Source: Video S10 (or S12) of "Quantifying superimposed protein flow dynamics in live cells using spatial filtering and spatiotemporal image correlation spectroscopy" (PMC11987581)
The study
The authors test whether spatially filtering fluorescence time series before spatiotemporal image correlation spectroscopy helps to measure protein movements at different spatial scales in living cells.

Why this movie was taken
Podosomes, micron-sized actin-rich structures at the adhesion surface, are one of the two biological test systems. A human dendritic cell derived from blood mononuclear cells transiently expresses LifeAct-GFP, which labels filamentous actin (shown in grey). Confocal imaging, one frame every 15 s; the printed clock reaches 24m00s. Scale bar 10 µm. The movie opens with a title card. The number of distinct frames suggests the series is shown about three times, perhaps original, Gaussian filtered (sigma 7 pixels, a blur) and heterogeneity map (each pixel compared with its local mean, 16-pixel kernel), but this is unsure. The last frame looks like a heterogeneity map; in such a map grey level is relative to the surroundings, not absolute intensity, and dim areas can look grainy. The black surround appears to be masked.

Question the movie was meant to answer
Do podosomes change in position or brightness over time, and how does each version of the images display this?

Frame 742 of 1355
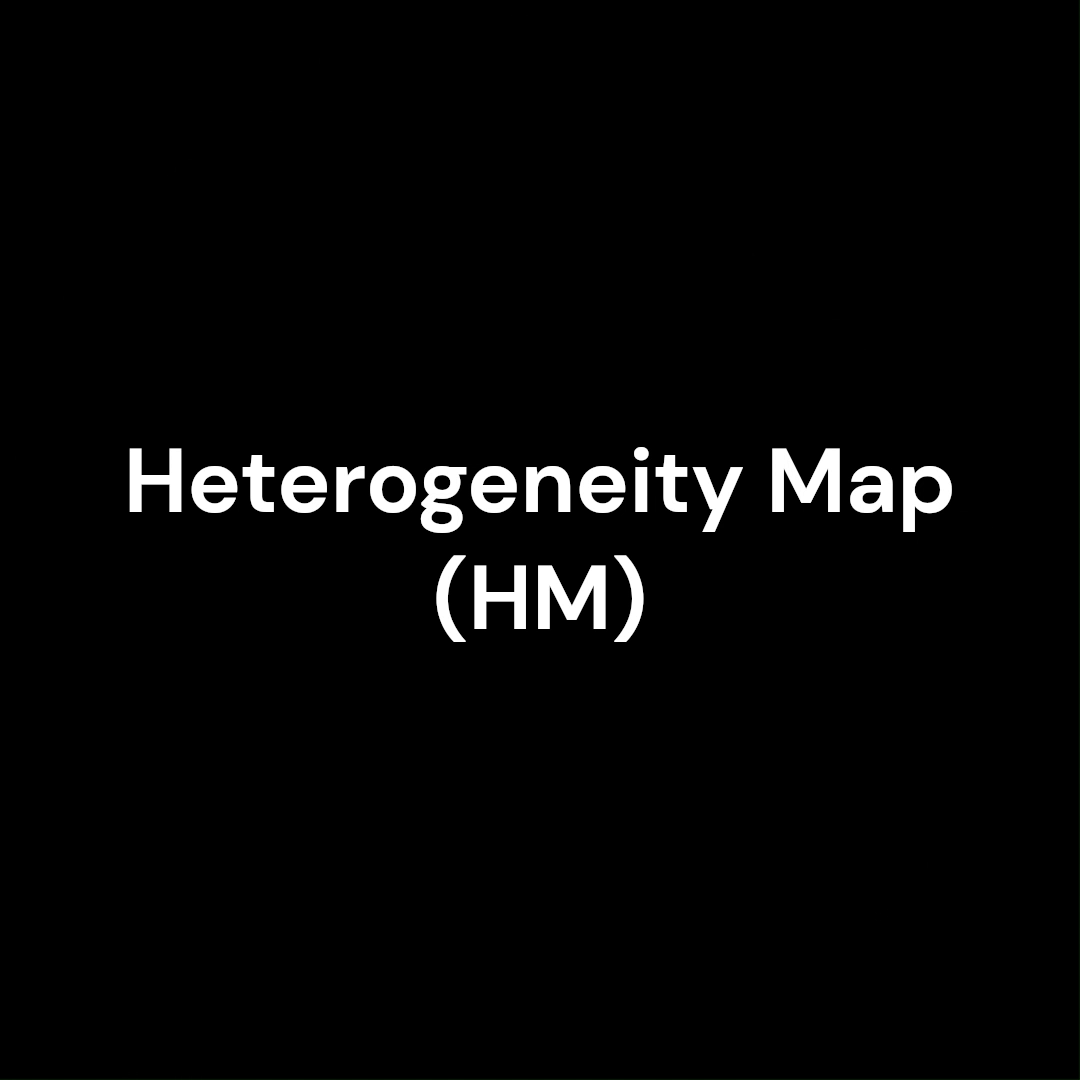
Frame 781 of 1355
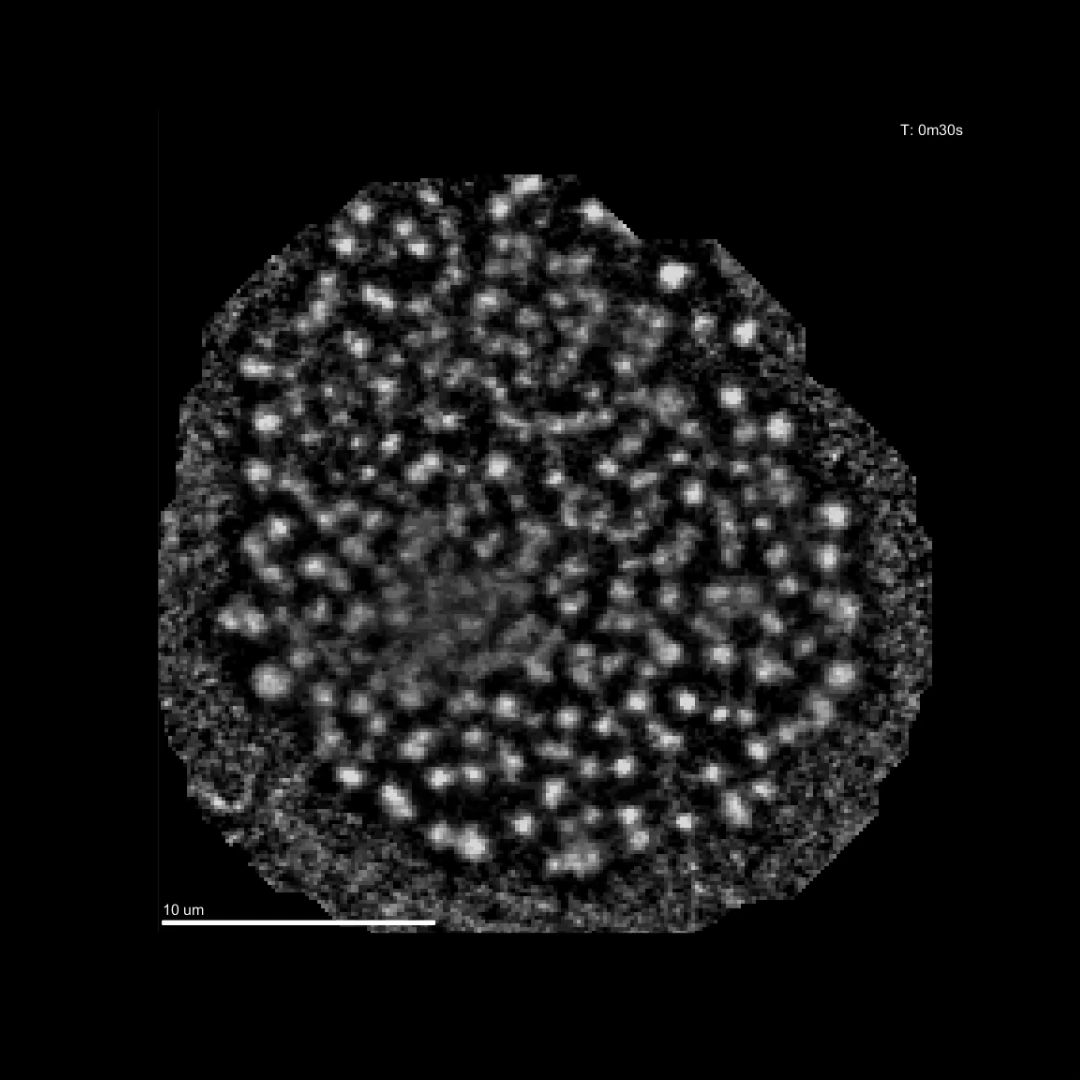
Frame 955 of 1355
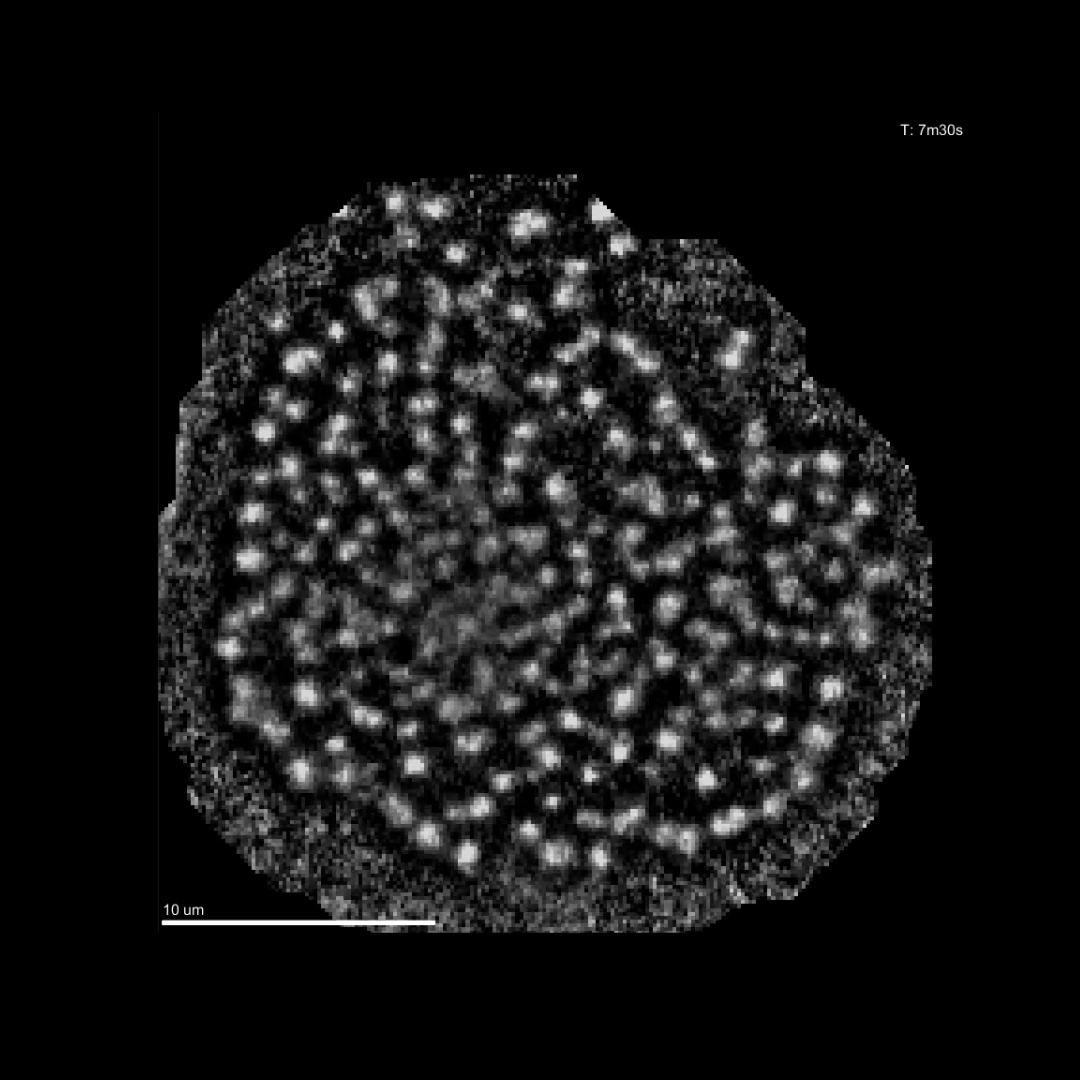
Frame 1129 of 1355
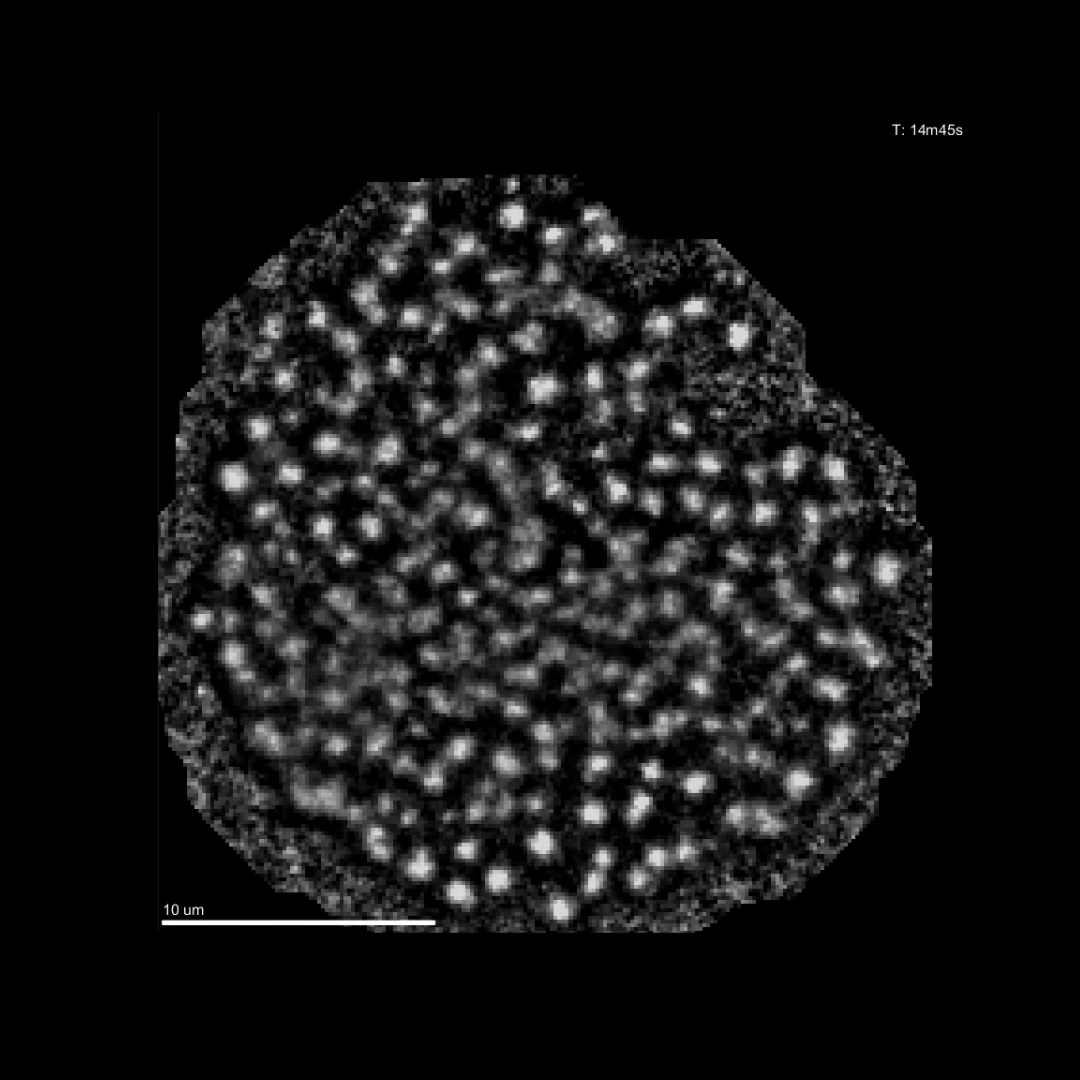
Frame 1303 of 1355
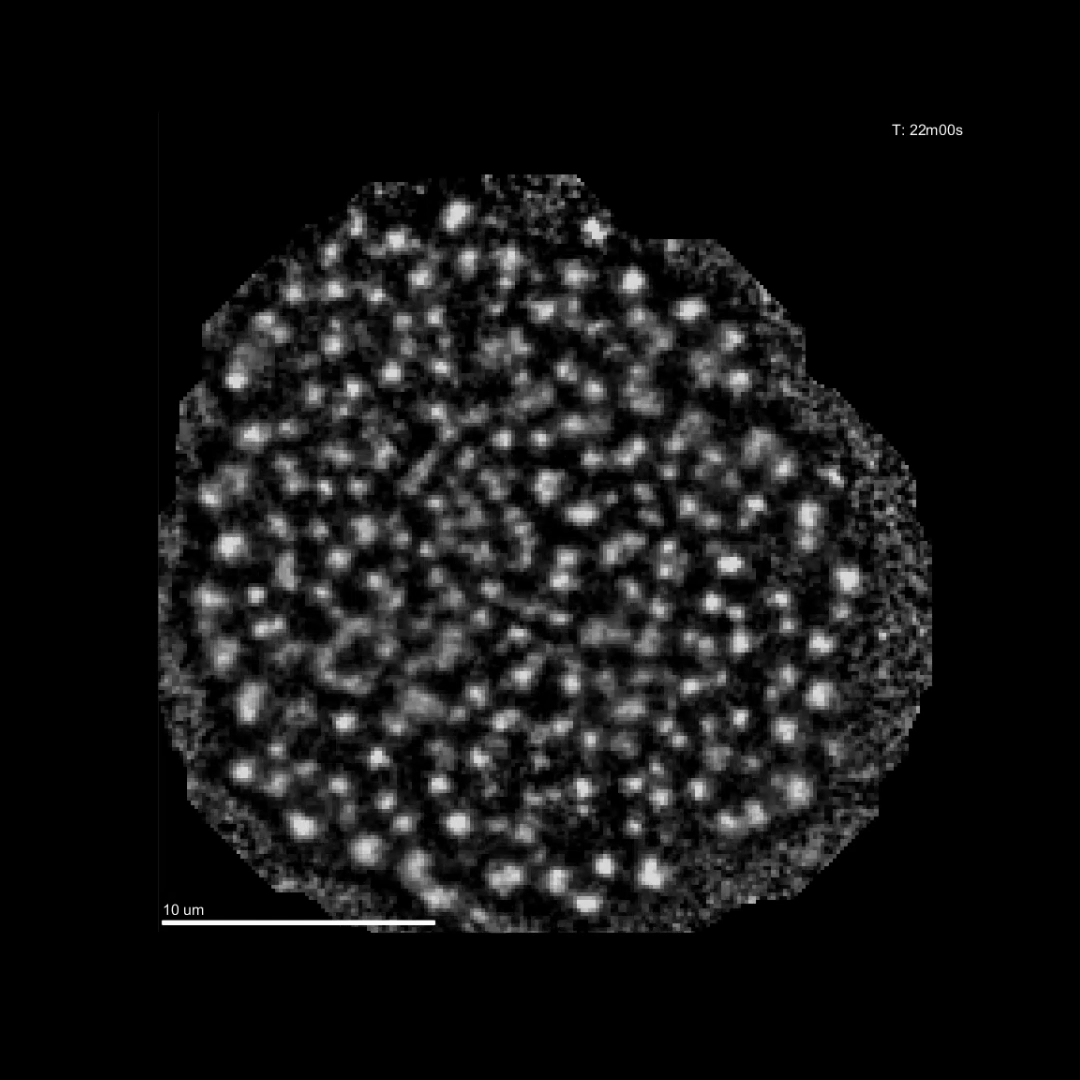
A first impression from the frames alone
A podosome outpost site is reused after its territory empties. Seen: when the shoulder loses its cores, an isolated core or close pair remains in lamella-like ground (7:30, 7:45). After the barest interval near 10:00, a strong solitary core stands at 11:00 at nearly the same place, within about a core diameter by eye. A core is there again at 12:45, 14:15, 14:45 and 16:00, including when the gap behind it reopens. The unfiltered and blurred versions show the same isolated object. Known: an adhesive ring surrounds the actin core and the two can turn over differently. Inference: the site may keep a memory (residual integrin ring, scaffold, matrix feature or microtubule target) that re-seeds actin. Chance reuse or incomplete loss is possible, since weak cores are visible nearby at 9:30.

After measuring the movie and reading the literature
The outpost podosome dimmed but never left
An isolated actin-rich adhesion spot at the edge of one dendritic cell seemed to vanish and be rebuilt in place, but it is detectable in all 44 original images from 6:00 to 16:45, dimming and brightening, so no loss and re-seeding is seen.

The test that site memory needs, imaging an adhesion ring while the core is absent, cannot be run: only actin was labelled. The test that it needs first, showing that the core disappears, came out against it.

Podosomes are small actin-rich adhesions. The first reader saw a solitary core on the shoulder of a human dendritic cell, judged the area barest near 10:00, and saw a core at the same place at 11:00, suggesting a remembered site.

The isolated core is real. It sits at the same place in the original images and the heterogeneity map, mostly about 3 um from its nearest neighbour between 9:00 and 12:15, against a median spacing of 1.1 um. The two versions show the same images; their printed clocks disagree, and Methods support 15 s.

The emptying is not. From 6:00 to 16:45 a core stands above same-image bare ground in 44 of 44 original images; between 8:30 and 10:15 it does so in 8 of 8 images of both versions. At its dimmest it reads 18 and 16, where 164 ground windows never exceed 7.1, and then recovers to 66 and 51. A companion core about 2 um away truly vanishes by the same measure in both versions. The cluster mean is nearly constant while the core varies more than threefold, so focus is an unlikely cause. Against a clean account, the map lacks a separate peak at 12:15 and 16:45, the core moves off at 17:00, and the spot is near background at 23:45-24:00; none of these lies in the claimed gap.

The simplest reading is one stranded podosome, at times a merging pair, whose actin content fluctuates. The source paper and a later-opened model describe such fluctuations in general, although I found no clear period here. Replacement within 15 s is not excluded, and the cause of the dimming is untested.

The idea itself is in print: in mouse dendritic cells, persistent integrin structures host returning cores at about 17% of sites (PMC4179490). In this one cell, sites that did fall to background for at least 2 min regained a core in 66% of 50 cases, against 41% for matched empty points. That agrees with the published result, but events are not independent, and waves or substrate could contribute. It does not rescue the outpost claim.

None of four other movies gives an independent podosome series. Object confirmed; disappearance and reuse not; low interest.

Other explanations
1) True loss and re-seeding at a remembered site (the original reading): needs an image at background within the interval; 0 of 44 OI images. Likelihood here 0.04.
2) Gap-free replacement: one member of the close pair fades and drifts down-left at 8:15-9:45 while the other persists and strengthens. Probably contributes to the look of change; as the main account 0.10.
3) Focus or display change causing the dimming: cluster mean stays 49.9-52.9 during 6:00-16:30 while the core varies more than threefold. Likelihood 0.01. A compression ghost keeping the core visible is disfavoured because the separately encoded HM shows it in 8 of 8 images at 8:30-10:15, and loses the companion.
4) Chance reuse in refilled territory: moot, because the site was not empty.
SEPARATE, whole-cell: sites that did go empty refill more often than controls; an adhesion scaffold could explain it, but so could wave timing, cores too dim to detect, or uneven substrate.

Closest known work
PMC4179490 (opened), nearest: mouse dendritic cells with beta2-integrin-EGFP and Lifeact-mCherry. Stable integrin structures support return of actin cores to the same location after long gaps at about 17% of sites (810 podosomes, six plaques); core lifetime 196 s. SAME: dendritic cells, actin cores, and the proposed idea. DIFFERENT: mouse, TIRF, integrin imaged; here human DC, actin only, and the outpost core did not leave. LEFT AS NEW: at most a matched-control comparison in one human cell.
PMC10202956 (opened): human DC podosomes oscillate in F-actin and vinculin over several minutes; fits dimming without loss.
PMC5062568 (opened): correlated actin waves in human DC clusters; scratches appear to act as nucleation sites for reformation, relevant to a substrate rival.
PMC1779809 (osteoclast podosomes): seen in search only, not opened.

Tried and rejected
Linked tracking of the outpost broke at 8:00 when two cores merged; replaced by a fixed window with finer filtering. My earlier wording 'every image from 3:30 to 23:30' was withdrawn: the stricter per-image test fails in 1 of 27 OI images after 16:45 (17:00). Large-scale drift estimate was swayed by intensity waves; core-scale registration gave at most 8 px. No clear period: autocorrelation at 5-6 min is at most 0.16, so no oscillation is claimed, and the troughs about 5.5 min apart do not match the paper's typical 1-3 min. Outpost and shoulder brightness: -0.23 at zero lag; 0.58 at +2 min from a short autocorrelated record, not used. First former-site test with loosely matched controls was replaced. A vinculin, talin or integrin test cannot be run on this data.

